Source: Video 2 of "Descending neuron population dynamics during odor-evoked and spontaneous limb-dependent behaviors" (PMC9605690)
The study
The authors image the axons of many descending neurons (brain to ventral nerve cord) at once in tethered adult female Drosophila behaving on a spherical treadmill, and relate their activity to behaviour and odours.

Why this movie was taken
It is one of three averages, each aligned to the onset of one behaviour; here, walking. Top left: side view of a fly in one example epoch, with the behaviour label and time from onset (-1.0 to 4.0 s). The other five panels are Flies 1 to 5: two-photon coronal (x-z) sections of the cervical connective in the thorax. GCaMP6s (calcium) and tdTomato are expressed only in brain neurons, so labelled profiles here are descending axons. Colour is averaged %ΔF/F (blue low, red high; each fly has its own scale), relative to the first five frames of each epoch. Imaging was about 16 Hz. A red circle marks behaviour onset; it turns cyan when too few epochs remain, and that panel's image is then held. No scale bar.

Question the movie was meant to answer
Does activity in the connective change around the start of walking, where, and is it similar across flies?

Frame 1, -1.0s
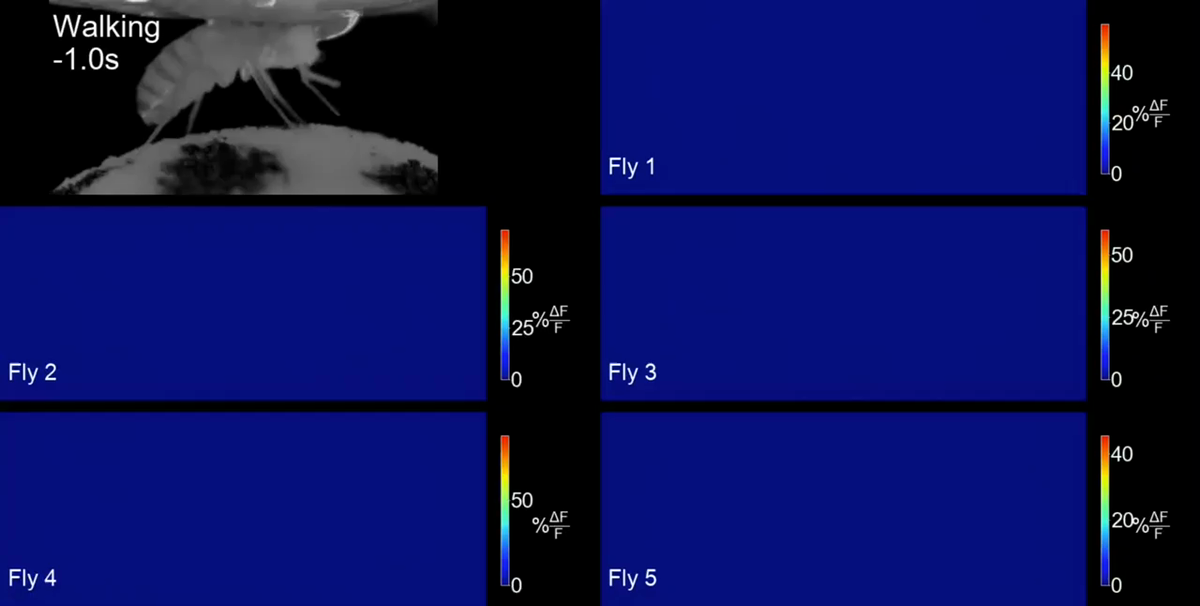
Descending neurons carry the brain's commands to the body: their cell bodies and dendrites lie in the brain, and their axons run through the narrow cervical connective to the ventral nerve cord, where local circuits and motor neurons move the legs. In *Drosophila* there are only several hundred to over a thousand such cells (about 350 per side by one count, PMC6019073), so a cross-section of the connective cuts across much of the brain's output at once. When an axon fires, calcium enters through voltage-gated channels and GCaMP6s brightens. The sensor rises over a few hundred milliseconds and decays more slowly, so it reports bouts of firing rather than single spikes. The experiment asks which axons change activity as walking begins, whether they lead or follow the legs, and whether the same regions are recruited in five flies.

One second before onset, the example fly stands on its middle and hind legs, with at least one foreleg raised ahead of the head, so it is not walking but may not be fully at rest. All five connectives sit uniformly near 0% ΔF/F, with no axon or tract standing out. This does not mean the neurons are silent: these frames define the baseline, so any steady firing is subtracted away. Only departures from the pre-walking state will appear from here.

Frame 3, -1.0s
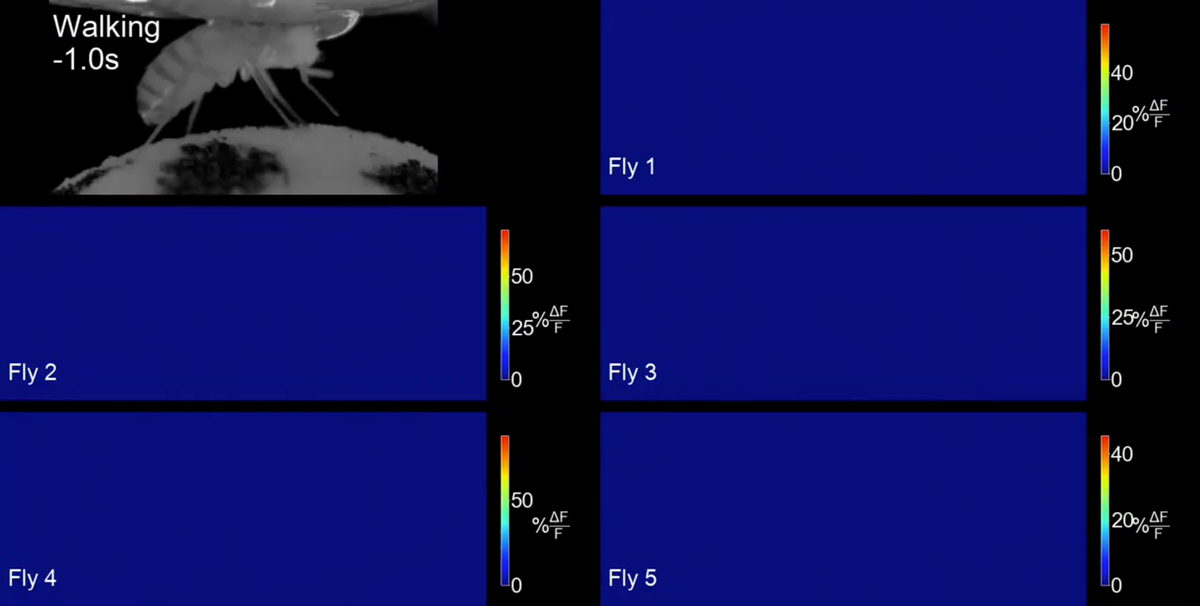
The descending axons show no departure from their pre-walking state, while the example fly begins to draw its raised foreleg back toward the body; the middle and hind legs carry the stance and the ball does not turn. The clock still reads -1.0 s, so only a small fraction of a second has passed, too short for a slow sensor like GCaMP6s to reveal much. These moments also probably fall within the first five frames (about 0.3 s at 16 Hz) that define zero, so flatness in all five connectives is largely built in and says nothing yet about whether the brain is preparing to walk. The small foreleg movement belongs to one epoch, but it shows that the second before scored walking need not be motionless.

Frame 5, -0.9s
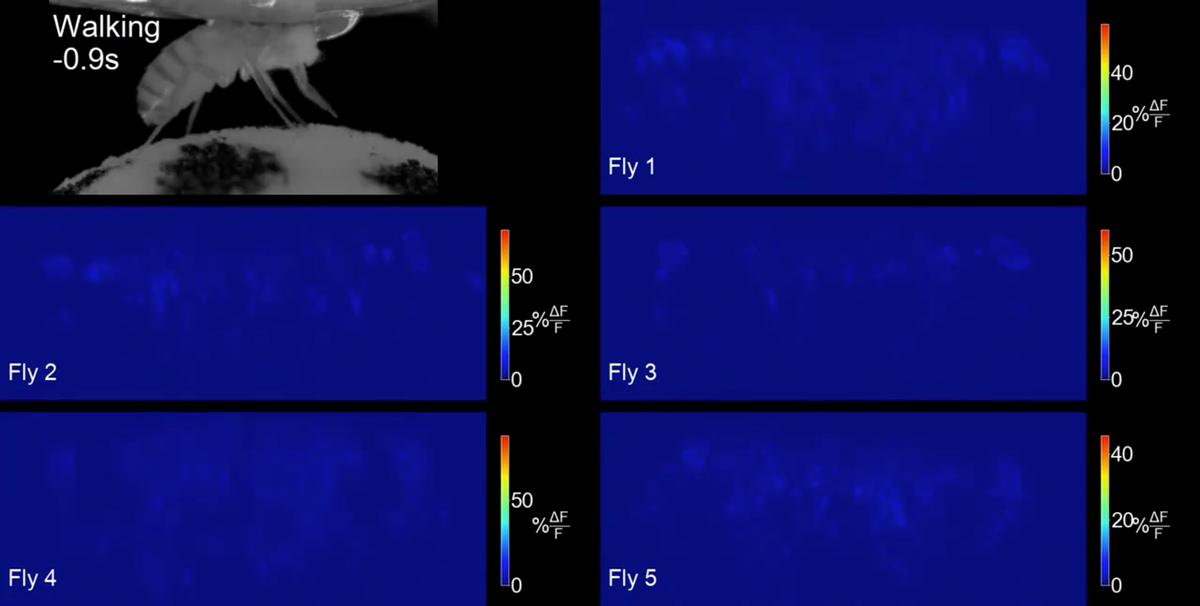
Descending axons in all five flies now depart very slightly from zero, by only a few percent ΔF/F. The faint signal forms small patches rather than a uniform haze, at both lateral edges of the connective and in scattered medial spots, most clearly in Flies 1, 2 and 5. The patches probably mark labelled axons or bundles. They do not yet show preparation for walking: at about 16 Hz, this moment still lies within the five frames that define baseline, so weak positive values can be ordinary fluctuation around that mean, residual motion or spontaneous firing. A sustained climb beyond this window would be better evidence.

The example fly lowers its raised foreleg toward the ball while its other visible legs hold their stance and the ball does not turn. This is probably a postural adjustment, not a step. It belongs to one epoch, so it cannot be matched to the averaged signals.

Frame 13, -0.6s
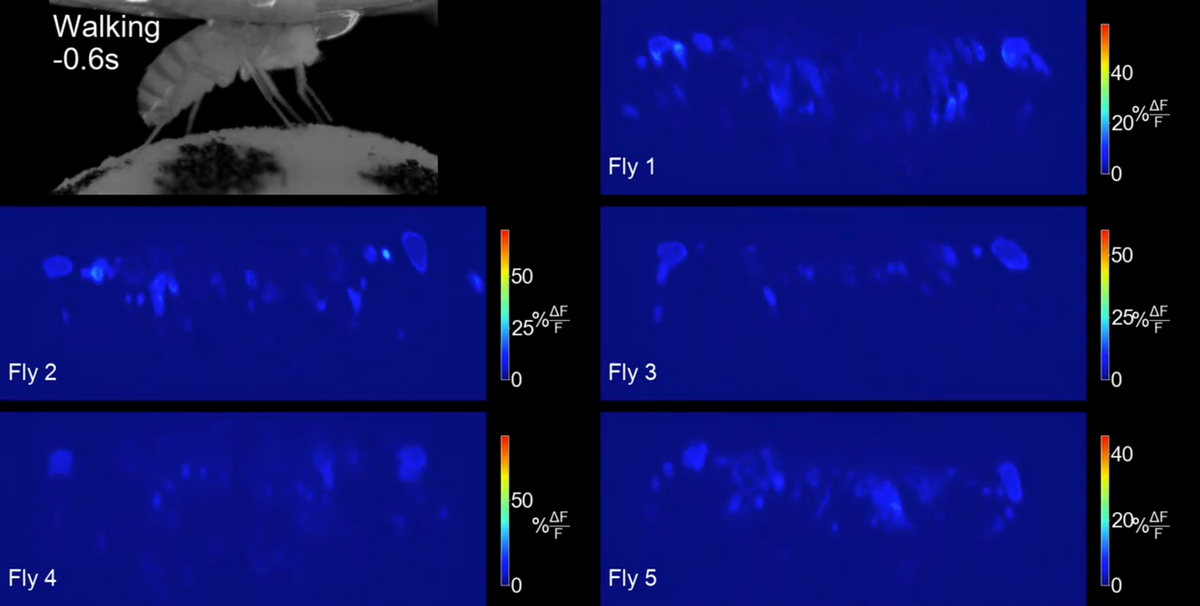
Descending neurons are now raising their calcium well before walking is scored. The faint patches seen earlier grow steadily in the same places, sharpening into discrete axon-like profiles in all five flies. The climb continues past the five baseline frames, which weakens my earlier reading of chance fluctuation. A profile at each lateral edge brightens in every fly, and medial groups join, most visibly in Flies 1, 2 and 5. Most reach only several percent ΔF/F, with a few spots in Flies 1 and 2 higher, at about 15-20%. Fly 4 looks faint partly because its scale runs to almost 90%: its lateral pair has risen 6-7%, much like Fly 1's. Any decreases are hidden, because the scale stops at zero.

This gradual, distributed rise could reflect preparatory drive, arousal, or small movements that precede walking in many epochs; timing alone cannot separate them. The example fly has settled its lowered foreleg near or on the ball but takes no clear step, and the ball does not turn.

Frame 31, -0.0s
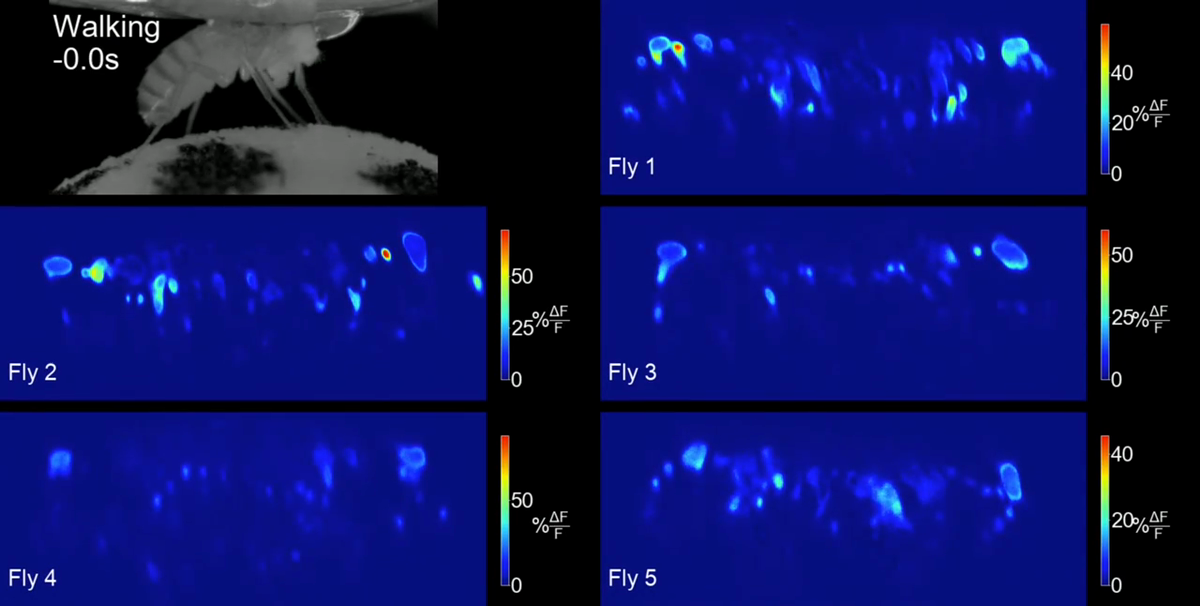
Descending axons keep accumulating calcium up to the scored start of walking, with the same profiles climbing smoothly and no sudden step. A small lateral profile in Fly 2 nears the top of its scale (about 70% ΔF/F), one in Fly 1 reaches about 50%, and most others stay well below, typically 3-7%. Recruitment is therefore widespread but very unequal. All five flies share the rise: the large lateral profiles stand at roughly 18-20% in Flies 1 and 4 and about 12% in Flies 3 and 5, although Fly 4's wide scale makes its axons look the dimmest.

Because GCaMP6s lags firing, these axons probably became more active before walking was scored. The ramp need not exist in single epochs: averaging abrupt starts at varied times would also look gradual. Large lateral profiles brighten most at their rims, perhaps because calcium enters at the membrane, though residual motion can produce similar edges.

The example fly lifts a foreleg forward at about -0.5 s and replaces it on the ball by -0.2 s, without turning the ball. If similar leg movements occur in many epochs, part of this early rise could accompany movement rather than prepare it.

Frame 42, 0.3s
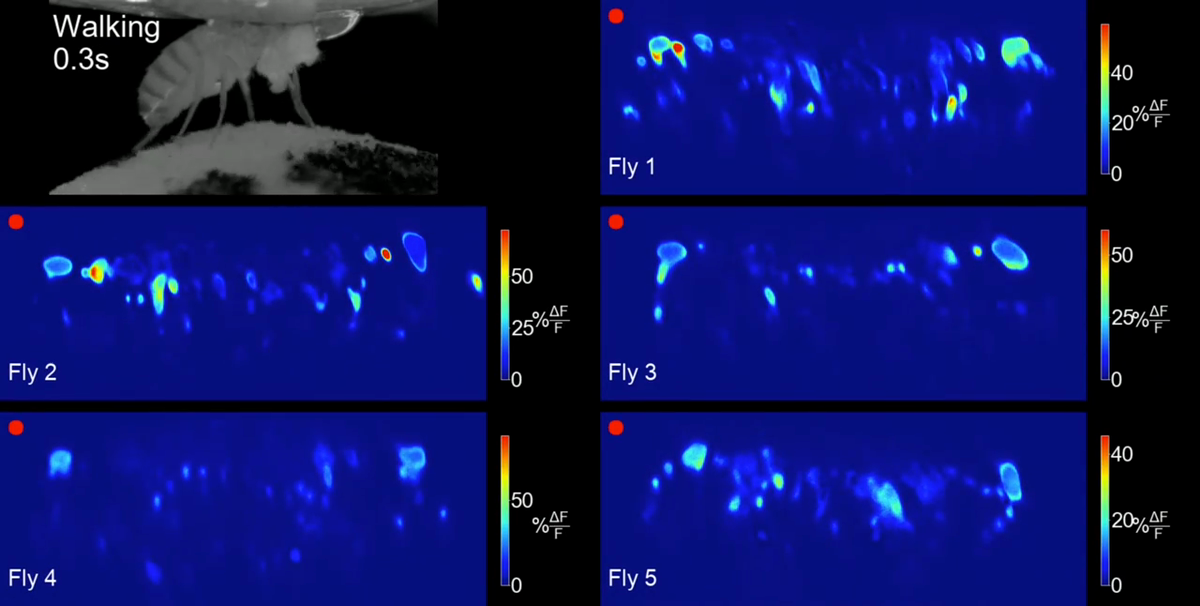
Descending axons keep gaining calcium as walking gets under way, with no abrupt step at onset and no clear new set of profiles. Fly 1's small lateral profile now reaches the top of its scale. A lateral profile in Fly 2 warms to about 60% ΔF/F and a small one in Fly 3 passes about 35%. The large lateral pairs rise by a similar proportion in every fly, for example from about 18% to 24-27% in Fly 4 and from about 12% to 14-17% in Fly 5. The axons already rising before onset therefore continue into walking, arguing against a brief "go" command that simply switches off. Ongoing walking drive, arousal or ascending feedback from the legs could each sustain this; GCaMP6s accumulation also smooths any sharp burst.

The example fly now walks: forelegs lift and land about three times in 0.3 s, and the ball's surface moves rearward beneath it, as expected for forward walking. Calcium shows no matching rhythm, but a slow sensor and averaging unsynchronised strides would hide one. Local circuits in the ventral nerve cord probably shape each step, while descending neurons set or modulate the overall state.

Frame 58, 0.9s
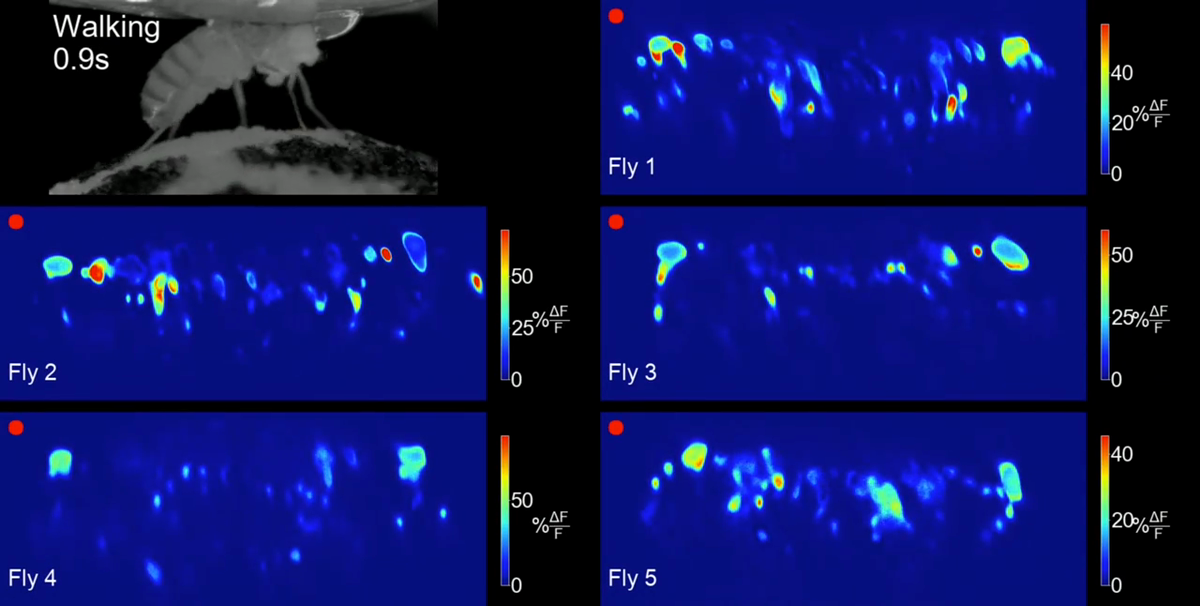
Descending neurons keep their walking-related activity going, and the calcium in the same axons continues to build through nearly the first second. No clear new set of profiles joins. In Fly 2, a lateral profile reaches the top of the scale and one at the extreme edge comes close, as do a small lateral profile in Fly 3 and a medial one in Fly 1. The large lateral pair in Fly 4 is now at 35-40% ΔF/F, the highest of the five flies' large pairs. Large lateral and smaller axons grow by similar proportions: in both groups, about half of the present level was already there at onset.

A rise this long outlasts what sensor lag after one brief burst would readily explain, favouring sustained firing. Leg or antennal feedback could add to it. The example fly keeps swinging its forelegs, and the ball's surface moves rearward until about 0.7 s, when the rearward roll almost stops. Forward progress therefore falters in this epoch while the legs still step; a brief hesitation or a sideways step or turn would fit.

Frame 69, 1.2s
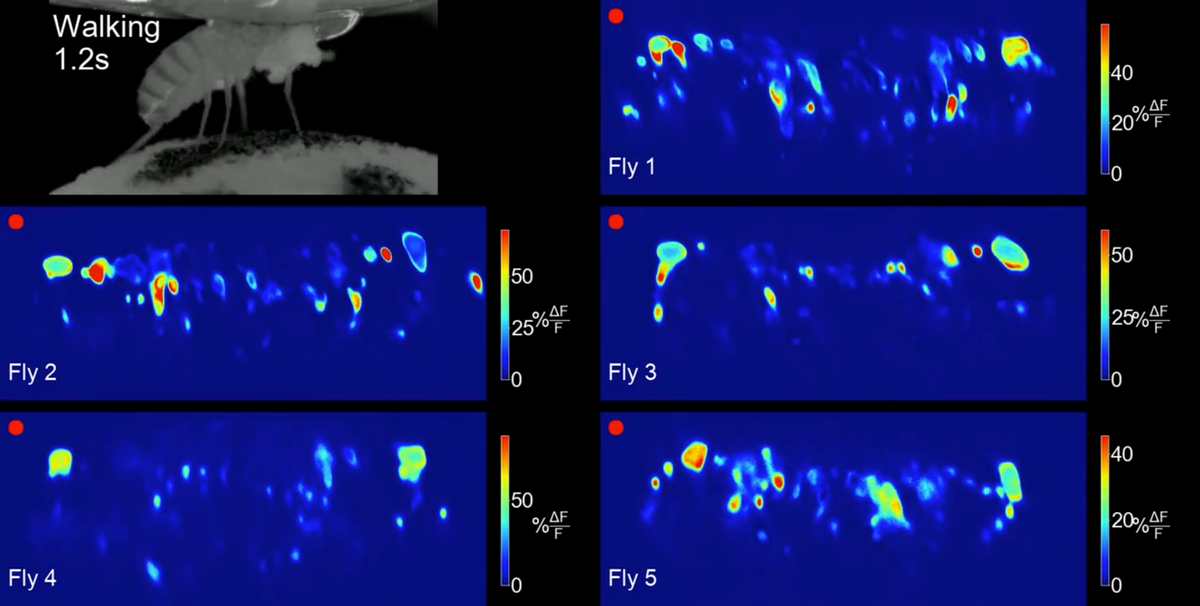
Descending neurons keep gaining calcium together, with no sign yet that large and small axons follow different time courses. Fly 4's lateral pair climbs from 35-40% to about 47-54% ΔF/F, and Fly 5's more active large lateral profile from about 27% to 36%. Most smaller axons below their scale limit also gain, by roughly 10% of their level in Fly 1 and 20-30% in the other four flies. Fly 3's large pair rises slightly and Fly 2's more active large profile goes from about 31% to 40%, so growth is shared by all five flies, while the profiles already at the limit could hide more.

A common climb across many axons fits continuing walking drive or arousal, or feedback from the moving legs or antennae; averaging over epochs in which walking strengthens at different times could also produce it. The gain on both sides in Fly 4 fits a shared walking signal better than drive for turning in one direction. In the example fly the ball stays almost still until about 1.0 s, then rolls rearward again as stepping continues.

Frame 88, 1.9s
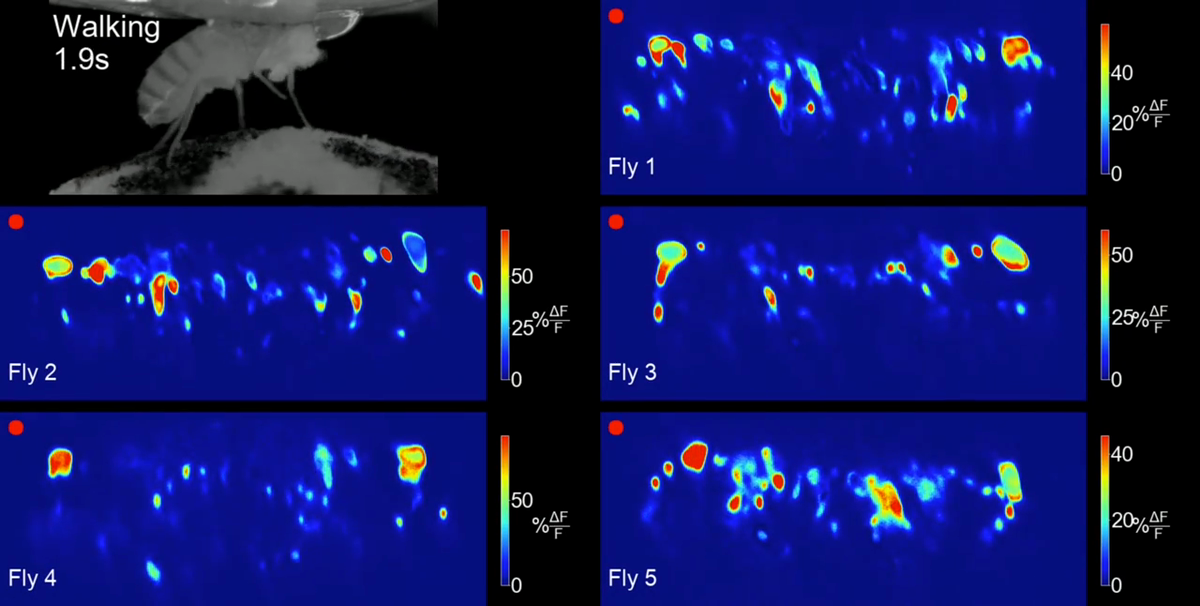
Descending neurons go on accumulating calcium almost 2 s into walking, in small axons as well as in large lateral profiles. Fly 4's lateral pair rises from about 50% to roughly 80% ΔF/F on one side and 65% on the other, Fly 5's large lateral profile reaches its limit (about 45%) with a stronger medial group, and Fly 1's opposite lateral profile warms. Fly 3 grows too: its large pair moves from about 25-28% to 33%, and its smaller axons gain by some 40% of their level. Smaller axons in the other flies gain about 25-35%. One small lateral profile in Fly 2 instead declines slightly, from about 23% to 18%, so not every axon follows the common climb.

The growth is probably continued or later-building firing, or feedback from moving legs and antennae. As shorter epochs drop out, the average could also shift toward longer or more vigorous bouts. Fly 5's other lateral profile stays near 25%, so the balanced gain in Fly 4 is not general; turning bias or unequal baseline fluorescence could explain this.

The example fly interrupts its forward walking: it raises and replants its forelegs ahead between about 1.4 and 1.6 s, and the ball rolls forward beneath it until about 1.75 s, as in a short backward movement. Rearward rolling then resumes.

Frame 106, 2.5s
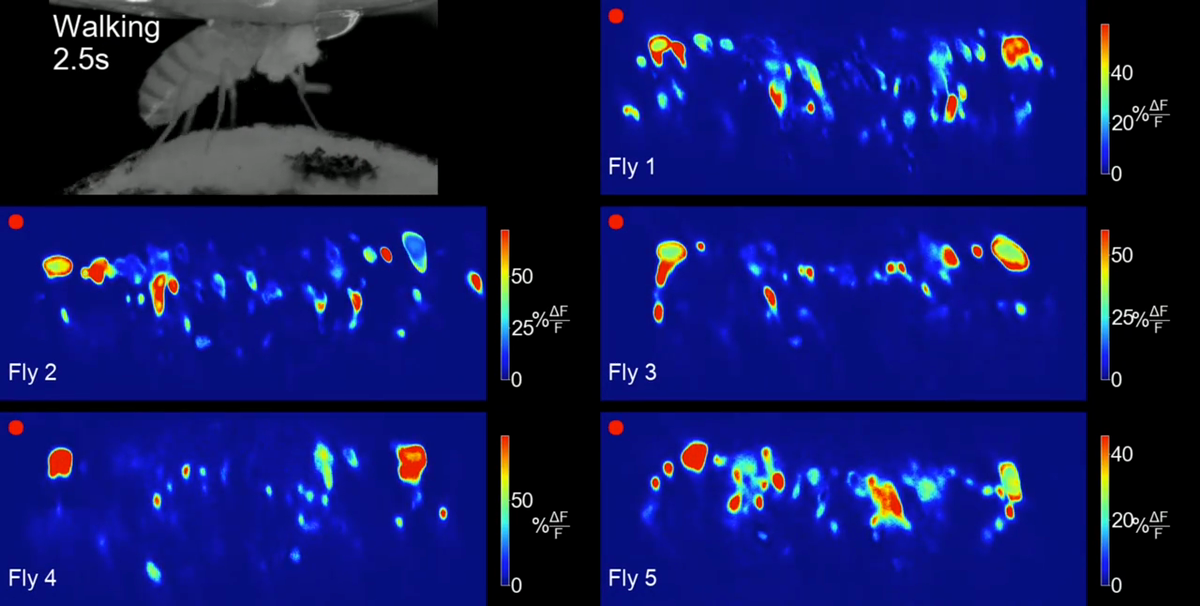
The descending axons are still gaining calcium 2.5 s into walking, over a broad part of the population. Fly 4's lateral pair now reaches the top of its scale (about 85-90% ΔF/F), one side first and the other catching up, so the gap between them was at least partly one of timing, though saturation hides any remaining difference. Fly 2's large lateral profile warms from about 46% to 55% on one side while its opposite stays near 20%, and Fly 3's large pair goes from 33% to 40%. Smaller axons below their limits rise by about 20% of their level in Flies 1, 2 and 5 and 30-40% in Flies 3 and 4.

A few axons keep their own time. In Fly 2, a small lateral profile that was at zero when walking began has doubled to about 37%, while another small profile declines to 12%, half its level at 0.9 s. These fit later and more transient recruitment, although changing epochs could mimic both. A faint ventral patch also emerges in Fly 2 from about 2.0 s, too weak to call a new population.

Growth this late makes a single onset command still less likely and favours sustained firing. The example fly keeps stepping, the ball rolls rearward, and it ends with a foreleg extended forward off the surface.

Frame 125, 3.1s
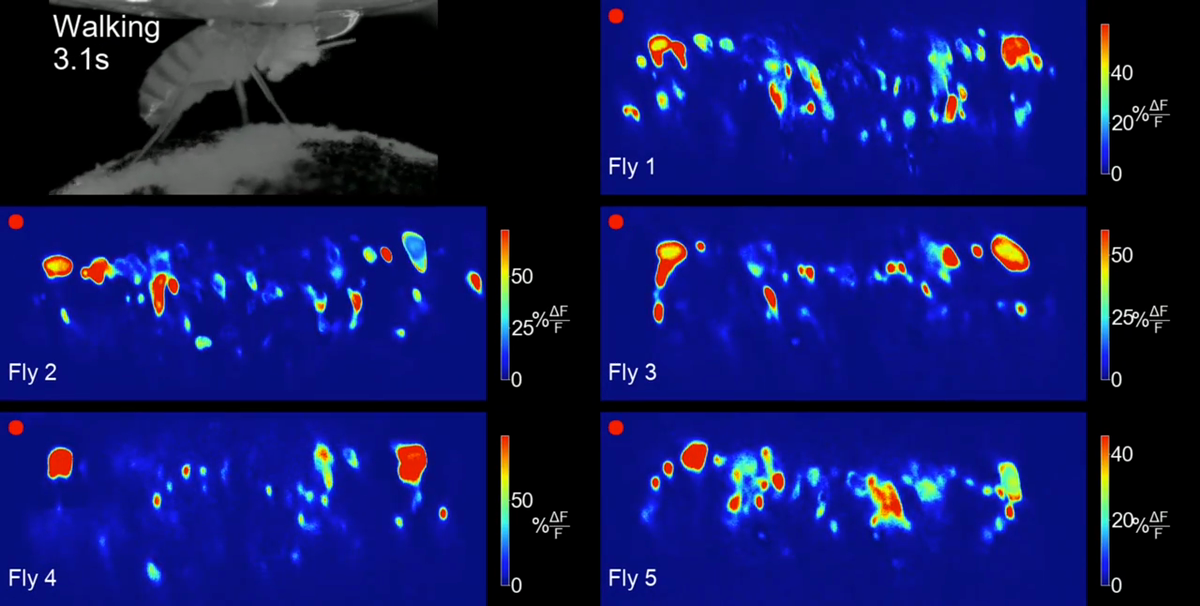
Descending neurons sustain their walking output past 3 s, and calcium growth is clearest in Fly 3: its large lateral pair climbs together from about 40% to 50% ΔF/F, and its smaller axons gain by a third of their level. Fly 2's large lateral profile warms from about 55% to 64% while its opposite stays low, and smaller axons in Flies 1 and 4 gain by a fifth to a quarter. Fly 2's ventral patch has risen steadily to almost 30%, but it appears in one fly only and one or two epochs with a large signal could produce it.

Growth is no longer universal: Fly 5's medial group barely changes and its less active lateral profile stays just below 30%, so much of that fly's population has levelled off. Fly 4's pair is saturated, so further growth there is hidden.

The example fly keeps moving its legs, but the ball's rearward roll slows sharply from about 2.9 s, and by 3.0-3.1 s the ball rolls slightly forward with a foreleg raised ahead. This looks like a pause with a small backward movement; whether the fly also turns cannot be told from this side view.

